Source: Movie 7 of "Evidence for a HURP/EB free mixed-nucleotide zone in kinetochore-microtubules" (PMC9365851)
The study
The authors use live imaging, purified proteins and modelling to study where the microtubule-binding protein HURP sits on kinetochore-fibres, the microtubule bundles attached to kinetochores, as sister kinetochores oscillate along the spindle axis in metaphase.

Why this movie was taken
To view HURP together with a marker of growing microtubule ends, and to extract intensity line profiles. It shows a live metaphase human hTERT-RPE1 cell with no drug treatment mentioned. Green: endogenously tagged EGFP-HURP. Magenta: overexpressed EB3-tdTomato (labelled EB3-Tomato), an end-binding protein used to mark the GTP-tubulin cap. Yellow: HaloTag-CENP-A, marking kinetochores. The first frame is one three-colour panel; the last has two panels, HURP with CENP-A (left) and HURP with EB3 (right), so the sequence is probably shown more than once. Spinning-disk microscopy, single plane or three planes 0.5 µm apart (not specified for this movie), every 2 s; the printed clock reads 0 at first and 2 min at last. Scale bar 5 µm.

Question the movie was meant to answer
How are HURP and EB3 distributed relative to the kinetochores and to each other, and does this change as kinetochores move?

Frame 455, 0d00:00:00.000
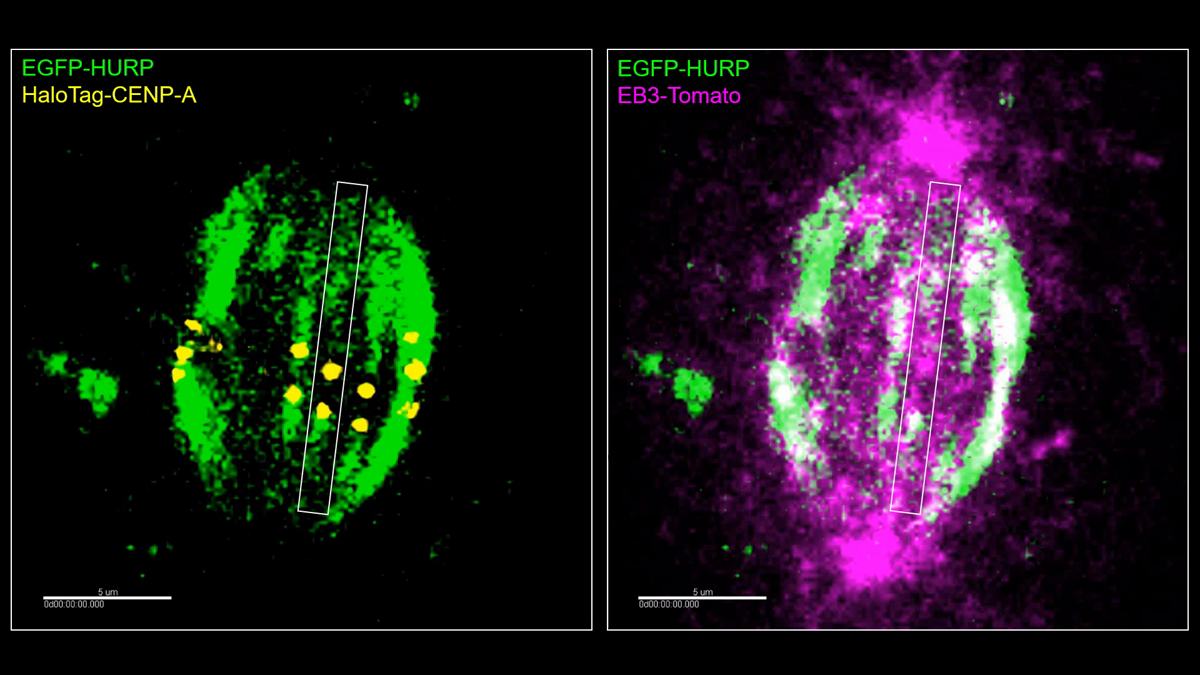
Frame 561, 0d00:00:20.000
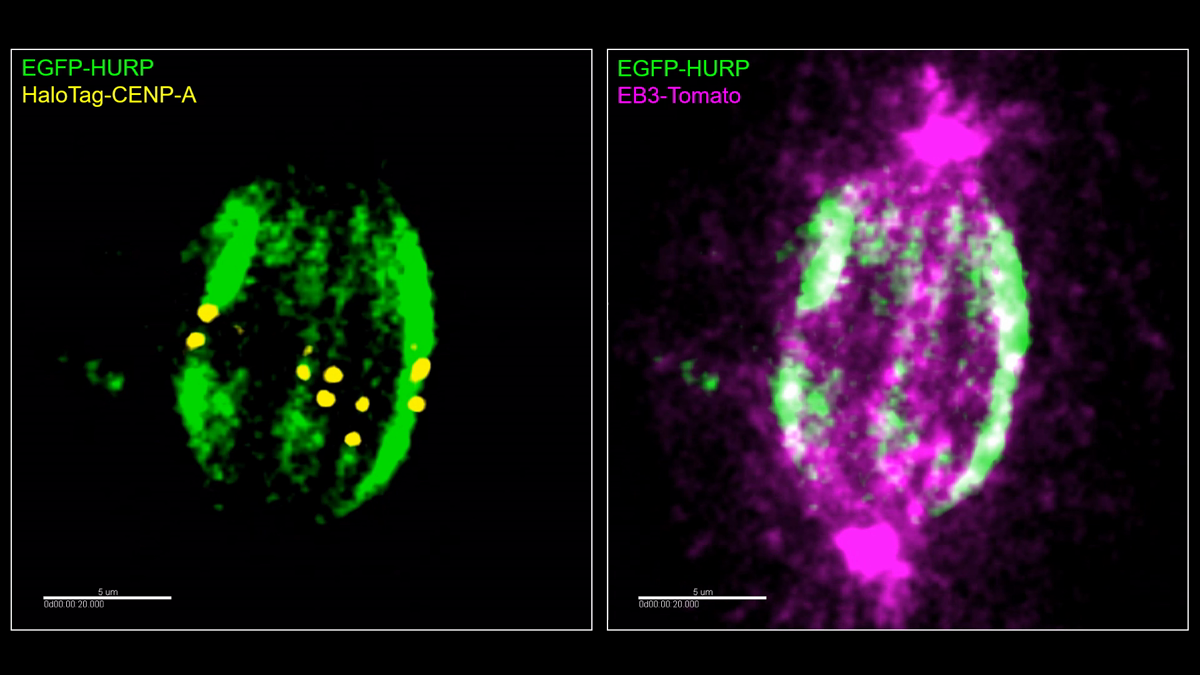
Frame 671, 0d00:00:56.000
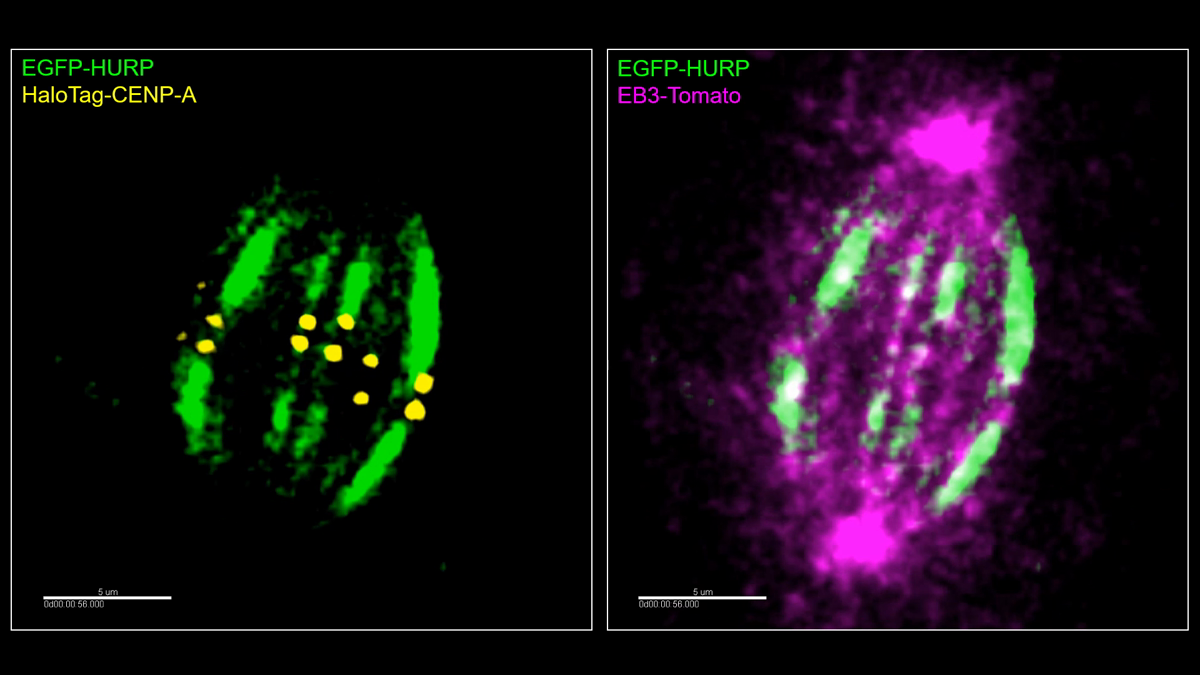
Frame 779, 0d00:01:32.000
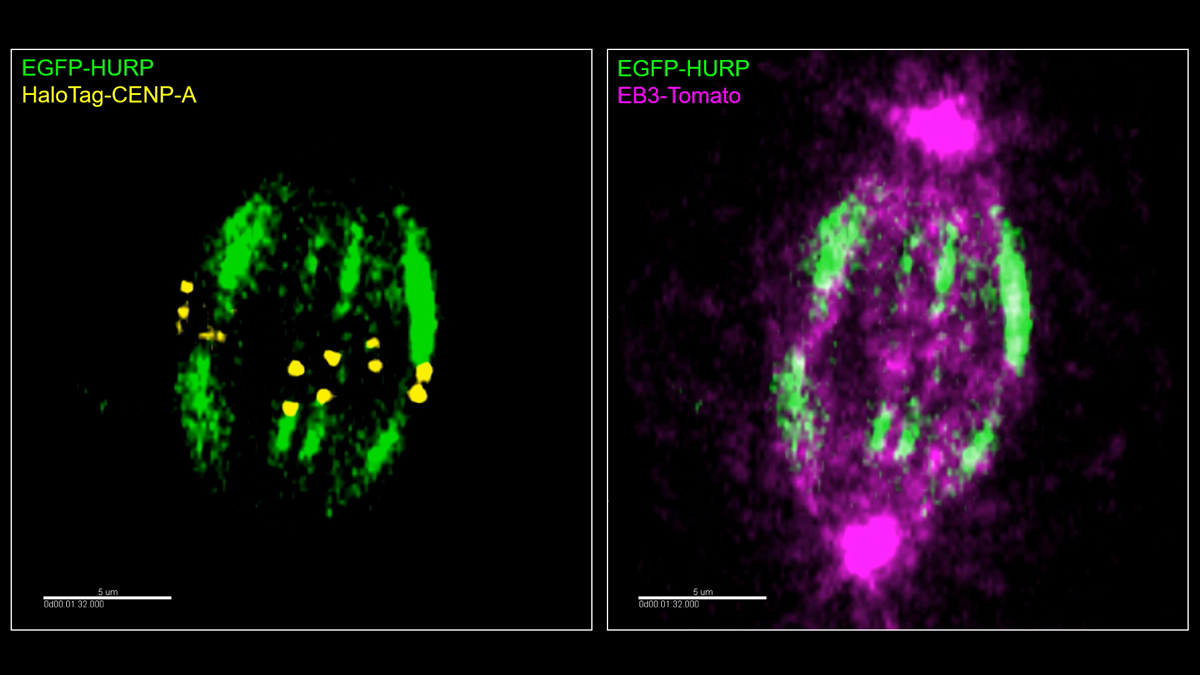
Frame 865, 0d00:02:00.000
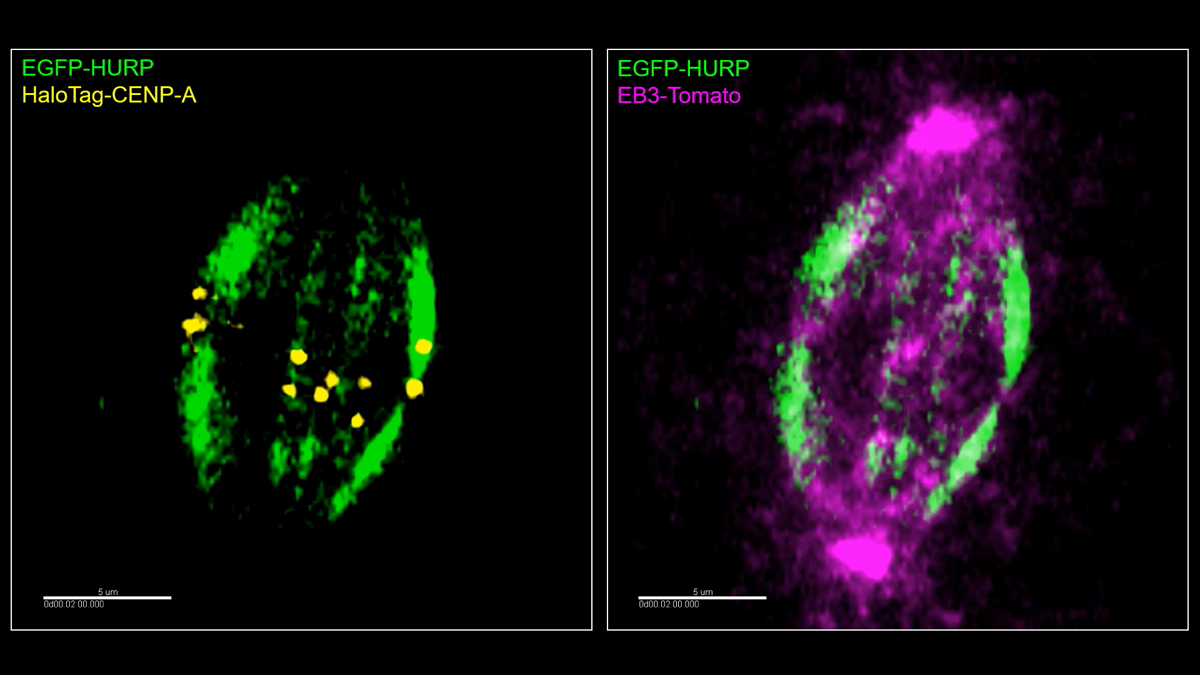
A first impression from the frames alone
Trailing fibres seem to have three zones: EB3 at the kinetochore, then lattice poor in both EB3 and HURP, then HURP. Frames: around 1:20-1:32 the EB3 patches lie at or just poleward of the trailing kinetochores. HURP starts roughly 2 µm or more farther poleward, with dim lattice in between. The notes treat EB3 and HURP as roughly complementary, but the EB3 patch does not fill the whole HURP gap. Knowledge: EB proteins read the GTP-like cap. Inference: the middle zone could be lattice that has lost its cap state but is not yet competent for HURP, such as mixed-nucleotide or not yet modified lattice. A simple mutual exclusion of HURP and EB3 would not leave such a zone.

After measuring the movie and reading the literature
Growing spindle fibres show an in-between zone
Behind most of the trailing kinetochores measured, the growing fibre shows a spot of EB3, then a stretch of one to three micrometres low in HURP with EB3 no longer concentrated there, then HURP; this is the source paper's own main result.

Whether lattice is present and in focus in the dim zone cannot be tested here: there is no tubulin channel and no raw stack. Within that limit the first reader's pattern is there.

As sister kinetochores oscillate, the trailing one sits on a growing fibre. I tracked two pairs in this movie and two in Movie 6 and aligned profiles to CENP-A. In the named frames, three zones (EB3 spot, gap, HURP at 1 µm or farther) appear in 20 of 26 trailing fibre-frames and 0 of 26 leading ones. EB3 peaks 0.14-0.18 µm poleward of CENP-A and falls by 48-59 display units within the first micrometre; HURP begins at a median of 2.0-2.3 µm. Over both cells the count is 58 of 107 trailing against 1 of 107 leading frames, and 5 of 6 trailing runs.

Some measurements went the other way. One trailing run (P1 lower, frames 560-680) had an EB3 peak but HURP from 0.44 µm. One leading kinetochore kept a significant EB3 peak; a published study reports mixed growth states within one fibre. EB3 in the gap matched off-fibre lines in 5 of 6 runs but exceeded them in one, and matched EB3 in the HURP stripe in 5 of 6 but was lower in one. So what sets the middle zone apart is mainly the lack of HURP beyond a small EB3 spot.

The reader's inference, lattice past its cap state but not yet competent for HURP, perhaps mixed-nucleotide, is the source paper's conclusion. Its title names a 'HURP/EB free mixed-nucleotide zone'; the text cites this very movie for it, Fig. 4E plots profiles from this cell with gaps of 1.12-2.19 µm, and Fig. 7 draws the zones. The suggested lattice test was done: HURP bound GDP lattice about fourfold more than GMPCPP lattice. Fixed cells show alpha-tubulin alongside marked HURP gaps, which argues against focus loss as the general cause.

The chemistry remains indirect. A reviewer preferred 'HURP/EB3 excluded zone'; the authors argued by elimination and showed that gaps persist when detyrosination is reduced. Their own model still places the HURP peak about 1.0 µm away with no zone, although the measured distance is larger, so slow HURP loading may supply part of the gap. The distribution is seen; the cause is inferred. Nothing substantive goes beyond the paper and its review file.

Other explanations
1. Small EB3 spot plus delayed HURP loading, no distinct nucleotide state (about 30%). For: the gap/stripe EB3 result and Fig. 6D above. Against: HURP FRAP half-time 10.08 s is short next to a median maximum gap lifetime of 45 s. Not testable here.
2. Tubulin modification or another regulator (about 15%). Against: gaps persist in parthenolide, and the authors argue against acetylation. Other modifications untested.
3. Fibre leaving focus (about 5% as the general cause; not excluded for any one fibre). Against: 1/107 leading frames, HURP on both sides of the gap, and the paper's fixed cells with alpha-tubulin shown alongside marked HURP gaps (Fig. 1E, G).
4. Black-clipped display exaggerating the gap (about 10% as a contributor to its length). A reviewer complained of darkened backgrounds. It does not by itself explain the leading/trailing difference. Raw data needed.
5. CENP-A bleed-through making the EB3 spot (about 3%). Against: 5/6 leading runs with bright CENP-A have no significant EB3 drop.
These overlap and do not sum to one.

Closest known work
PMC9365851 (opened): same movie, zone, line profiles and interpretation. Nothing substantive is left as new; mine adds only frame counts and the off-fibre/HURP-stripe EB3 comparison.
PMC4457160 (opened by passages): EB3 at metaphase kinetochores, small polymerisation bias and bursts on anti-poleward ones, mixed polymerisation states within a K-fibre. No HURP in the passages read. May explain the leading P1 kinetochore that keeps EB3.
PMC11549086 (opened by passages): HURP and Kif18A; cites the source; my term search found no EB3/HURP zone.
PMC2761489 and PMC6398475 (abstract openings only): EB recognition of nucleotide state in vitro.

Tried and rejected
Dropping P1 lower (560-680) as crowded: restored as a failed run. The earlier statement that EB3 in the gap equals the off-fibre level and is no lower than in the stripe: narrowed, since one run contradicts each half. Saturation and repeated frames checked and not the cause; bleed-through unlikely. Scale-bar detection failed. No bleaching correction; comparisons are within frame.

